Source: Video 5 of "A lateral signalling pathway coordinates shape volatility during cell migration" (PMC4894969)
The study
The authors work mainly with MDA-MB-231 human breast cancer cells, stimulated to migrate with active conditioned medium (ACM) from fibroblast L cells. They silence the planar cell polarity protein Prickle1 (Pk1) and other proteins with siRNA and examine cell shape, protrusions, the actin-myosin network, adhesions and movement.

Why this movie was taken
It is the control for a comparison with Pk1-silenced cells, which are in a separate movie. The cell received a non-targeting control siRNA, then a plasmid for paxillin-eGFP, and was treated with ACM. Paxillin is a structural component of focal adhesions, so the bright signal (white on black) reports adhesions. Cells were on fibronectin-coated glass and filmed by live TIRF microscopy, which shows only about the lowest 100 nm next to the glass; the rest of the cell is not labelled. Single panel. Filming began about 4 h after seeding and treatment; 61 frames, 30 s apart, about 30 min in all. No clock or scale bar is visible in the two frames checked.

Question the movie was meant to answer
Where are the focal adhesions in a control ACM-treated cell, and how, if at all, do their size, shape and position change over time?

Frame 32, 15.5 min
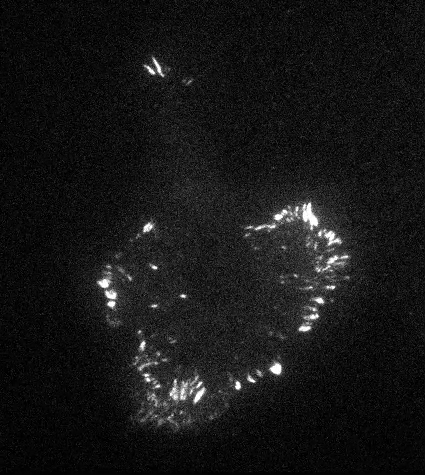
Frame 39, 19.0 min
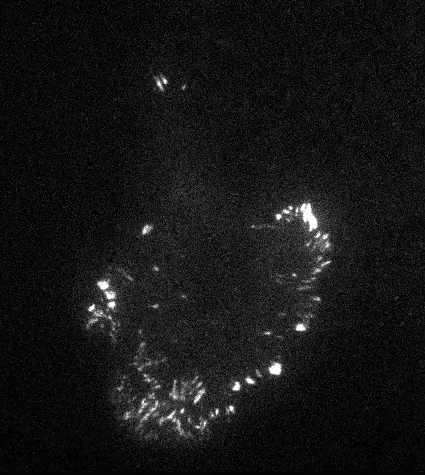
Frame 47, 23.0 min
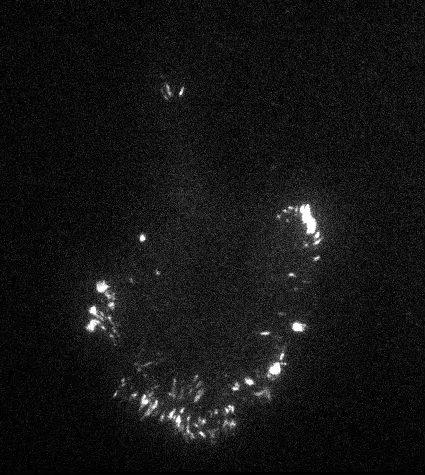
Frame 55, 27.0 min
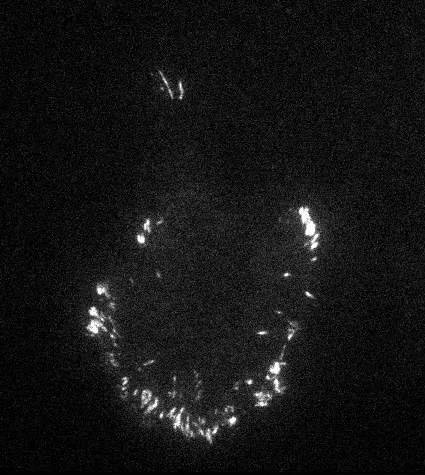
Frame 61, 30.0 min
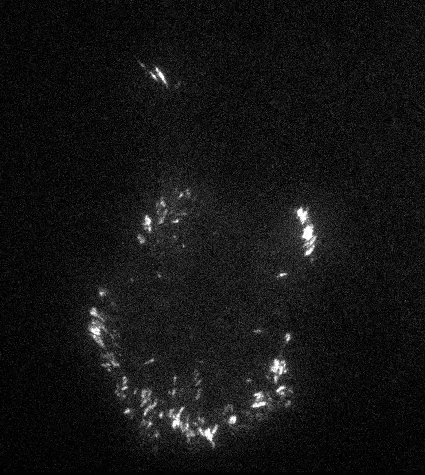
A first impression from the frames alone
A thin paxillin strand grows along the margin from one large adhesion toward its neighbour before that neighbour breaks up. Frames: a short spike of paxillin appears on the flank-facing side of the largest adhesion at about 21 min. It lengthens from 22 to 24.5 min while the neighbouring plaque is still compact, and spans most of the gap by about 26.5 min. Only then is the plaque drawn out along the same line, leaving a small remnant by 29 to 30 min. A short cross-bar also crosses the strand's base from about 24 min. This order differs from note 8, which treated the strand as something left behind by the plaque. Established: focal adhesions usually lie across the margin at the ends of actin bundles, so a long, thin paxillin line along a concave edge is unusual. Inference: paxillin may be assembling along an actin arc or under-edge bundle that joins the two anchors, and that link may then help dismantle the weaker one. It could also be a chain of tiny adhesions left under a retracting edge.

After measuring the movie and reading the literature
Beaded adhesion line forms along a cell flank
In one crawling breast cancer cell, a short beaded line of adhesion protein formed along the cell's side next to its biggest adhesion a few minutes before the next adhesion broke up; two of the four such lines I examined in two cells were followed by loss of a neighbour, too few to show that the line causes it.

The decisive tests, a membrane or actin label and cutting the strand, cannot be run on these movies. What follows is order and position, with no demonstrated cause.

The strand is real, in one event in one control cell. A thin paxillin line appears at frames 42-43 (21 min) on the flank side of the large corner adhesion. Its contrast rises from -7 ± 6 to about 120 grey levels at frames 47-49 and is gone by frame 60; drift and focus do not explain it. The first reader was right about origin and order: it starts at the large adhesion, and the neighbouring plaque declines only from frames 49-51, 3-4 min later.

The bridge does not hold. About 10 px of a 30-px gap fill within roughly a minute, beads extend this to 18 px by frame 48, and growth stops. The far third fills from frame 52, from the plaque's side, while the near part fades. The near part stays within 1-2 px sideways while the plaque moves about 14 px. That favours small substrate-bound adhesions, though a fibre or fold is not excluded.

The margin already lay close to the line. Corner paxillin rises about 60% over frames 42-51, with new adhesions on both sides of the large one. The flank above was fading, and the plaque drifting inward, before frame 42. Against my reading, four of those flank sites are finally lost only at frames 44-52, after the strand began.

I followed four edge-parallel strands in two cells. Two were followed by loss of a neighbour: this one, and a late strand in the Pk1-silenced cell, where the adjacent cluster fell from 558 to 178 over frames 23-35. Two were not: the upper strand of this cell and an earlier one in Movie 6 beside the same cluster, which stayed unchanged. Since 39 of 96 bright sites in the main movie were lost anyway, by a rough count, two of four is not evidence of cause and does not rule it out.

The paper does not mention the strand in the passages read, and Fig. 5a shows this cell only at 0, 15 and 30 min; Fig. 4 and Supplementary Fig. 4 do not show it. The nearest paper opened, PMC3396643, reports focal complexes along concave edge arcs. Only the live timing beside a failing neighbour is left as new. I judge it a new case of a known kind, adhesion assembly along a concave edge (about 65%); the actin arc is inferred, and a causal link is about 15% likely.

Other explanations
(1) Strand is a tension link that helps dismantle the weaker neighbour (first reader): about 15%. For: lead of 3-4 min, and the plaque's last lobe forms on the same line. In Movie 6 a strand at (383,290) is bright from frame 23 and the neighbouring cluster falls from 558 (frame 23) to 178 (frame 35) while the strand stays bright. Against: only 2 of 4 strands. Movie 6's earlier strand at (359,289), frames 11-17, leaves the same cluster unchanged (556 at frame 11, 552 at 17, 645 at 19), and the main upper strand has no large partner that is lost. The main strand never bridges the gap and fades with the plaque. Loss is common anyway: 39 of 96 bright sites in the main movie were lost (approximate, sites overlap).
(2) Retraction fibre or folded edge in the TIRF field: about 15%. For: thin and on the margin. Against: fixed beads and 1-2 px lateral shift while one anchor moves about 14 px. Not excluded without a membrane marker.
(3) Residue of the retreating plaque (note 8): under 3% for the near part; correct for the late far third.
(4) Focus, bleaching, drift or scaling artefact: under 2%. The plaque core and large adhesion are display-saturated, so their changes are lower bounds.

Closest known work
NEAREST: PMC3396643 (opened at passages). Actin arcs form along concave edges after blebbistatin washout, with focal complexes 'usually located at their tips or along the length'. Same: small adhesions along a concave edge. Differs: drug recovery, fixed vinculin, no neighbour loss.
PMC8610420 (opened at passages): stress fibres in Drosophila follicle cells carry stationary paxillin adhesions along their length and a terminal adhesion that slides with the trailing edge. Same: stationary plus sliding adhesions. Differs: epithelium, basal fibres.
PMC11217342 (opened at passages): induced myosin-II burst, then adhesion sliding and disassembly. Differs: optogenetic, centripetal, no strand.
PMC7877910 (opened at passages): cortical stress fibres with end adhesions, mostly under the nucleus.
Abstract only: PMC4484447, PMC4714978, PMC3718327.
LEFT AS NEW: only the live timing, one beaded strand forming 3-4 min before the neighbouring plaque's loss, in 1 MDA-MB-231 cell. None of the 10 searches returned a paper describing it.

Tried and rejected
My first draft said strand-then-loss occurred once only; tracing Movie 6 showed a second instance, so that statement is withdrawn. Rejected: drift, duplicates, bleaching and focus; growth from the plaque, except the late far third; a continuous bridge. The elongated-object detector found edge-parallel objects (under 15 degrees) in 16 of 161 detections in the main movie and 13 of 403 in Movie 6, so they are a minority; it merges neighbours and recounts objects, so it is not a control-versus-knockdown comparison. The site-loss count (39 of 96) uses overlapping boxes and some duplicates, was not scored for presence of a strand, and so gives only a rough base rate. Diffuse-edge profiles place the margin only to several px. Not possible: actin, myosin or membrane co-imaging, laser cutting, further control cells.

